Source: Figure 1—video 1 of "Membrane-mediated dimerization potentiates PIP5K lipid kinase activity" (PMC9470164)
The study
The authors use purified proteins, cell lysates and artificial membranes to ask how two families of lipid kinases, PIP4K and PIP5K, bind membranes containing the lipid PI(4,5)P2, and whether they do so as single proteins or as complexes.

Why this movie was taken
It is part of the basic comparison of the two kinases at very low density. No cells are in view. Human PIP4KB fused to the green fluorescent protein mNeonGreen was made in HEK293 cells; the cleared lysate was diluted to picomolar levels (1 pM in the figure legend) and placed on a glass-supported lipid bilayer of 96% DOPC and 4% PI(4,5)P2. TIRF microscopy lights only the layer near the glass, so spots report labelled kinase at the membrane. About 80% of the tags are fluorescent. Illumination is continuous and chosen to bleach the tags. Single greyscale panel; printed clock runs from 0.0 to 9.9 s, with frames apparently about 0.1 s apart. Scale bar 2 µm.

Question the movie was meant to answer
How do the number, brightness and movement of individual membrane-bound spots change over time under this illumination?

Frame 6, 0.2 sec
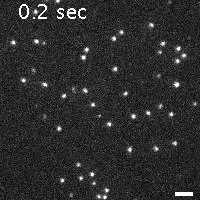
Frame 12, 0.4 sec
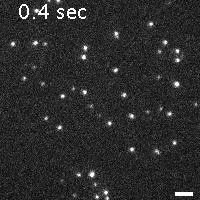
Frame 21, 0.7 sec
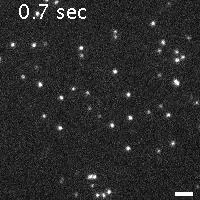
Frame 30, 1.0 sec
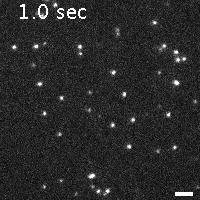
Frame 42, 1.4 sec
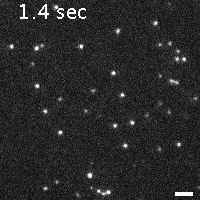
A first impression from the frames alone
A bright complex is lost just as another brightens or appears about 1.9 µm away, twice. Seen in frames: at 0.3 s a fully bright particle vanishes with no dim stage while a spot about 1.9 µm away gains signal. At 8.9-9.0 s a bright particle falls to a trace while a bright one appears about 1.9 µm away in bare membrane; the original site is bright again at 9.1 s. Lateral diffusion at about 0.07 µm²/s cannot cover this distance in 0.1 s. Inference: kinases may leave, pass briefly through the water layer and rebind nearby, as known for other membrane-binding proteins. If so, disappearance overestimates escape and each kinase searches more membrane than its slow lateral diffusion allows. The second event is weaker because the original particle also returns, so blinking plus an unrelated landing fits too.

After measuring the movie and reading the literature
One possible kinase hop along the membrane
Twice in one movie a bright membrane-bound kinase spot vanishes as another gains light about 1.9 µm away; one of the two could be a hop, the other looks like a blink beside an unrelated landing, and such pairs are not clearly more common in this movie than chance allows.

The whole-movie test did not confirm hopping for PIP4KB, and the decisive experiments (flow, viscosity, two colours) cannot be done on these files. What follows separates the sightings from that explanation.

PIP4KB is a stable dimer, so a fully labelled particle usually dims in two steps as its tags bleach. The first reader saw two bright particles disappear at once while another gained light about 1.9 µm away. Both of the 2 events are real in the pixels. In the first, a spot drops to background between 0.2 and 0.3 s and is not seen again in the steps measured; a neighbour 1.94 µm off gains about one particle's worth of light and later separates into two spots. In the second, a spot nearly vanishes at 8.9 s as another appears 1.97 µm off; the first is back at 9.1 s, 0.17 µm from where it was. Ordinary diffusion, 0.051 µm²/s, cannot cover this distance.

The second event ends with one particle more than it began. Brief in-place dark gaps are common, about 1.6% of track-frames, and another bright particle shows one without a close partner. A blink beside an unrelated landing is the simplest account, although the light shared between both sites in one image is also what a hop would give. The first event could be a hop or a coincidence, about even.

Across the movie, loss-gain pairs 0.9-2.2 µm apart within one image number 3, two of them the seed events, against 1.03 after time shuffling (p = 0.067). Bright pairs alone give p = 0.17, and zero lag does not stand out from other lags. An earlier, stricter detector also found no excess but missed the seeds. Hopping in 20% of losses would have been detected, 10% probably (optimistic power 0.77).

The other movies disagree. In Alexa647-PIP5KB 8 pairs occur against 2.5 expected (p = 0.002 uncorrected), with a peak at zero lag; 6 of 8 look by eye like one spot moving 1.2-2 µm, one is short and one is ruled out by order. In mNG-PIP5KB there are 5 against 5.3, no excess. A third, sparse movie is borderline (2 against 0.37). So 1 of 3 movies is clear, after several tests, and dye blinking there was not measured.

Nothing read in the source paper reports hops; its step plots stop at 0.8 and 0.5 µm. Hopping is known for C2 domains on bilayers and PTEN in cells. Only the protein would be new, and that remains a lead for PIP5KB rather than a result for PIP4KB.

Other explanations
1. Coincidence of unrelated bleaching or dissociation with a landing. For: the authors note new binding during imaging (Fig 1H legend); shuffling gives about 1 pair where 3 are seen, p = 0.067. Against: similar size of gain and loss in event 1, though display clipping at 255 weakens that match. About 48% for event 1.
2. Blink plus landing. Favoured for event 2 (75%); for event 1 about 5%, as the spot stays dark.
3. Ordinary lateral diffusion. Excluded: 1.9 µm in 0.1 s needs about 9 µm²/s against 0.05 measured.
4. Image artefact. All distinct images differ strongly and evenly, neighbours stay in place, and the event 1 arrival persists and separates; under 2%.
5. For Fig 2-video 1: dye blinking plus landing, or chance after several tests (4 movies, several distance windows, a detector relaxed after a first run). In-place blinking was not measured there, and the 20-40 px window is also mildly raised (9 against 5.6, p = 0.10). About 45%.

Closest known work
Nearest: PMC4671060 (opened, passages). C2A domains on supported bilayers make micrometre jumps attributed to trips through solution; a jumping molecule can appear dimmed at both old and new sites in one image. Same: bilayer, TIRF, distance, split-light signature. Differs: C2 domains, D about 2 µm²/s, jumps frequent and statistically separated from new arrivals.
PMC4161299 (opened, passages). PTEN hops in living Dictyostelium, rebinding probability 0.086, falling to zero towards 2 µm; blinking is told apart by its small displacement. Same: vanish-and-emerge logic. Differs: cells, another enzyme. It cites earlier PH-domain work by Knight and Falke, not opened.
PMC11405805 (search opening only), later PIP5K work, not opened, so it may report hopping.
What would be new is only the protein, PIP5KB or PIP4KB; no paper on their hopping appeared in six searches.

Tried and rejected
A local-mass change map gave 8 pairs at 12-22 px at its lowest threshold (2.7 expected, p = 0.002) but no excess at any higher one (p from 0.15 to 1); crowded and moving clusters create false pairs, so it was not used. The first pair detector found no excess but missed both seed events, so it was relaxed until it recovered them; this choice favours the finding and is a caution on the p values. Checks and most of 30 gave no output. A bright loss at step 36-37 coincided with a bright landing at step 37, 10.7 µm away, and the lost particle came back in place. A bright loss at step 70 was followed by a spot about 1.6 µm off, but that spot had been there before its own blink. Not run: power of the test in the mNG-PIP5KB movie, in-place blinking in the Alexa647 movies.

